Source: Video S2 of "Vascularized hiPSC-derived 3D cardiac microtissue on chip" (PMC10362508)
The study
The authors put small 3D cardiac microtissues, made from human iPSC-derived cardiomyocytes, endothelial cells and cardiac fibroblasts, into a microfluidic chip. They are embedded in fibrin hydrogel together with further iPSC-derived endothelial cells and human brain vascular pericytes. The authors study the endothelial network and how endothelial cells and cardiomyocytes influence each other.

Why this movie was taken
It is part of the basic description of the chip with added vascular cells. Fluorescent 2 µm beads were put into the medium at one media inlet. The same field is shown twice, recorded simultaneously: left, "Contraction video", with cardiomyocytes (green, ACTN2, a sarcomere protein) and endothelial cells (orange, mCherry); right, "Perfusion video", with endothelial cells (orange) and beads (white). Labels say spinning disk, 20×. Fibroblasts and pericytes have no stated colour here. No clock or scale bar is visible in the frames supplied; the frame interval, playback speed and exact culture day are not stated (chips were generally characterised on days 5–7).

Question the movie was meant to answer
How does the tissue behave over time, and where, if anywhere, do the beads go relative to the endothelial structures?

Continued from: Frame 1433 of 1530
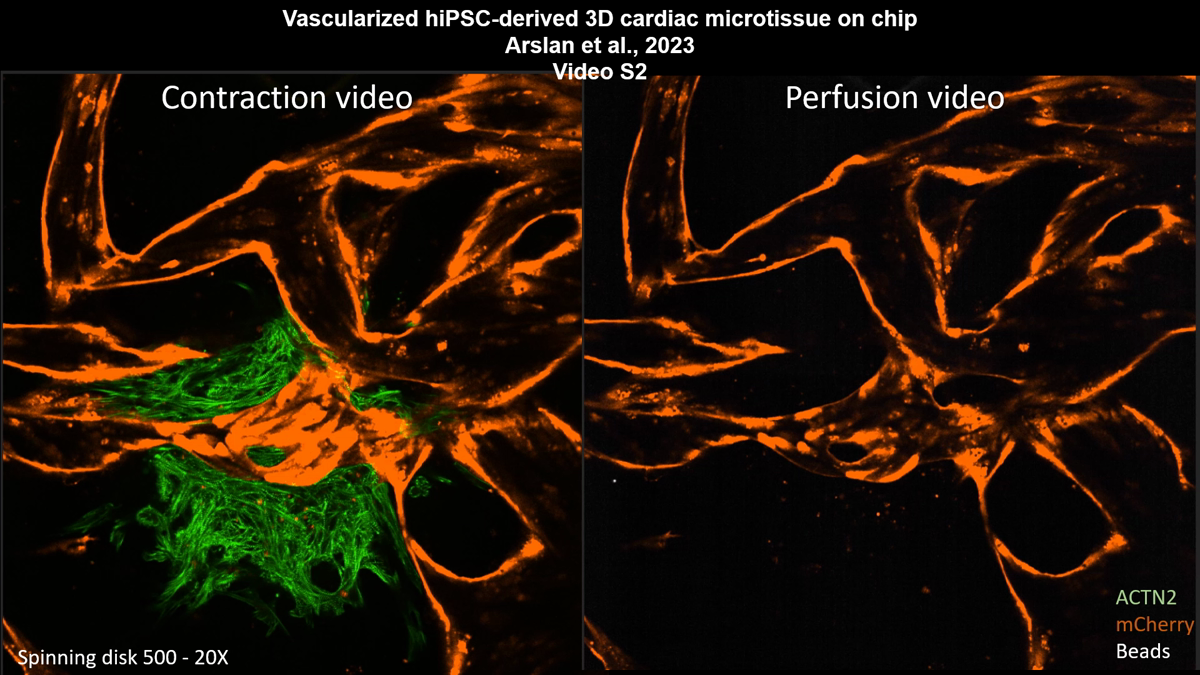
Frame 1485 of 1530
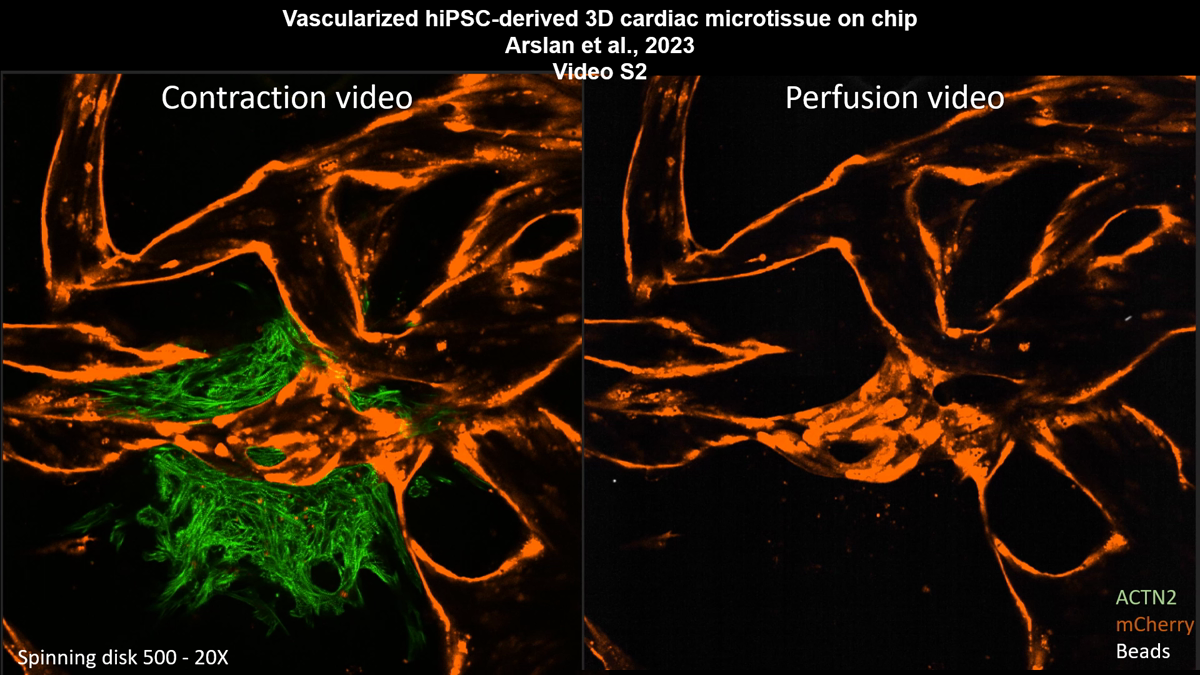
A new bead enters the wide vessel right of the core, first appearing near the field edge while the perfusion-panel core is at rest and then farther in as the core begins to contract. This is probably the upstream end of the outer route, and the entry before contraction again favours inlet pressure. A fainter streak lies lower in the outer channel in the same exposure as the entry, so beads still pass there too. The perfusion-panel core fills abruptly as its next beat begins, after a rest similar in length to earlier ones, so the cardiomyocytes keep a fairly regular rhythm. No bead is resolved inside the core.

The contraction panel replays its first beat: the filled core gives way to the dense upper patch with ACTN2 fibrils across the centre, refills while fibrils still cross it, then reopens and settles slowly. The ACTN2 patch looks broader and more diffuse near peak contraction and shifts only slightly, supporting motion largely through depth. Recovery fits elastic recoil followed by a smaller viscoelastic settling.

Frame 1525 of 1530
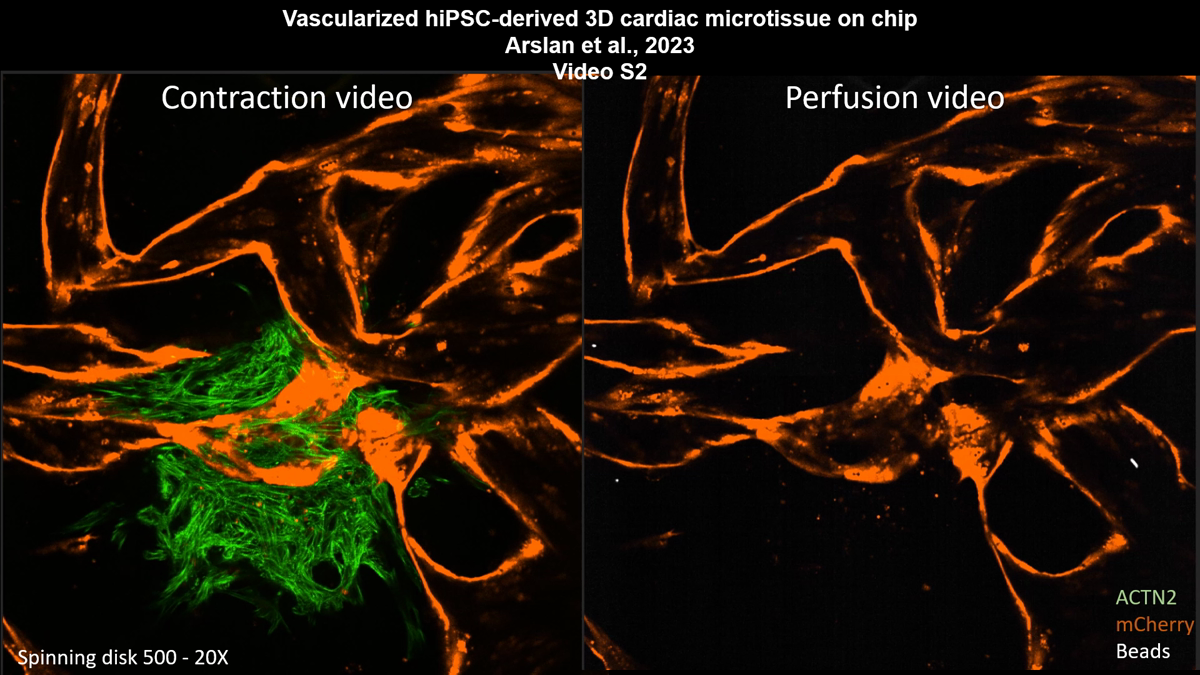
The outer vessel carries a bead inward while the microtissue contracts, so pressure-driven flow through this wide route continues during the beat, unlike the narrow channels of the core. As the perfusion-panel core passes from filled to dense-patch state, the bead moves farther into the wide vessel, then leaves view. A streak next appears between the large loop and the outer wall, matching the earlier route, although it need not be the same bead.

A short streak also appears between the paired walls of the long branch on the far side of the microtissue, and a bead-like spot between two converging walls nearer the feeding vessel. They probably mark further open branches, but single sightings show neither flow direction nor a connection to the core.

The contraction panel ends on a replay of its second beat, the dense endothelial patch appearing before ACTN2 fibrils cross the centre. The perfusion panel, which is not repeated, shows the tissue still contracting in the same way. The movie thus ends with good evidence for flow around and into the core, beat-driven movement within it, and one probable passage out of it.

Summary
Cardiomyocytes with ACTN2-marked myofibrils beat against mCherry-positive endothelium that forms both the microtissue core and the vessels around it. Contraction moves the core from a gapped resting form, through a filled stage, to a dense patch crossed by fibrils, probably partly through depth. The core recoils quickly and then settles slowly, while distant vessels and the outer lower cardiomyocytes hardly move. The contraction panel is one two-beat clip of about 172 frames, replayed to the end (frames 1, 691 and 1381 are the same image), so it cannot show stability over time. The perfusion panel is not repeated. Seven contractions begin in it at fairly regular intervals (frames 160, 385, 583, 796, 1006, 1234, 1477), each with the same recoil as far as the movie runs.

The vessels carry beads, singly and at intervals. At rest beads creep toward and through the core, so inlet pressure probably drives a slow net flow. Contraction disturbs it: beads in the core jump back into the feeding vessel and return on relaxation (frames 583–658 and 796–871). The wide outer vessel keeps carrying beads forward during beats. True speeds and beat rate cannot be given without the frame interval.

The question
Largely answered. The tissue beats repeatedly and returns to the same shape. Beads move between endothelial walls: in the vessel leading to the core (frames 82–385), into the core (frames 463–583), through it beneath the small opening (frames 871–1006) and along its far part (frames 1084–1234), and in the wide vessel and the channel outside the large loop. A spot outside a wall stays in place apart from a slight nudge at each contraction, as expected of a bead trapped in fibrin. These vessels are open, and the core is very probably perfused. One bead tracked to the far edge of the core is followed one exposure later by a bead in the outer channel (frames 1219–1249), a probable exit; another possible one follows the upper margin (frames 991–1036). No single bead is followed without gaps from feeding vessel to exit, and a single plane cannot show every connection.

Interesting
1. The beat appears to pump luminal fluid to and fro: core beads are expelled backwards by about a third of the core's length and return on relaxation. Coronary vessels are similarly compressed in systole and refill by suction in diastole (PMC3968589). The two jumps are clear; bead identity across one exposure is inferred. Test: faster bead tracking with blebbistatin or pacing at constant inlet pressure.

2. The core stream probably joins the wide outer vessel, which bypasses the narrow core. Contraction may also push beads forwards, as at both candidate exits. The join is likely but not proven. Test: volumetric tracking of beads in two colours, one per inlet, with pressures reversed.

3. An ACTN2-positive patch sits in an endothelial opening skirted by a bead (frames 871–1006). Perfused endothelium may wrap small cardiomyocyte groups, shortening diffusion distances. Their closeness is fairly certain; benefit is unknown. Test: 3D imaging with lumen dye and hypoxia or metabolic reporters, with and without flow.

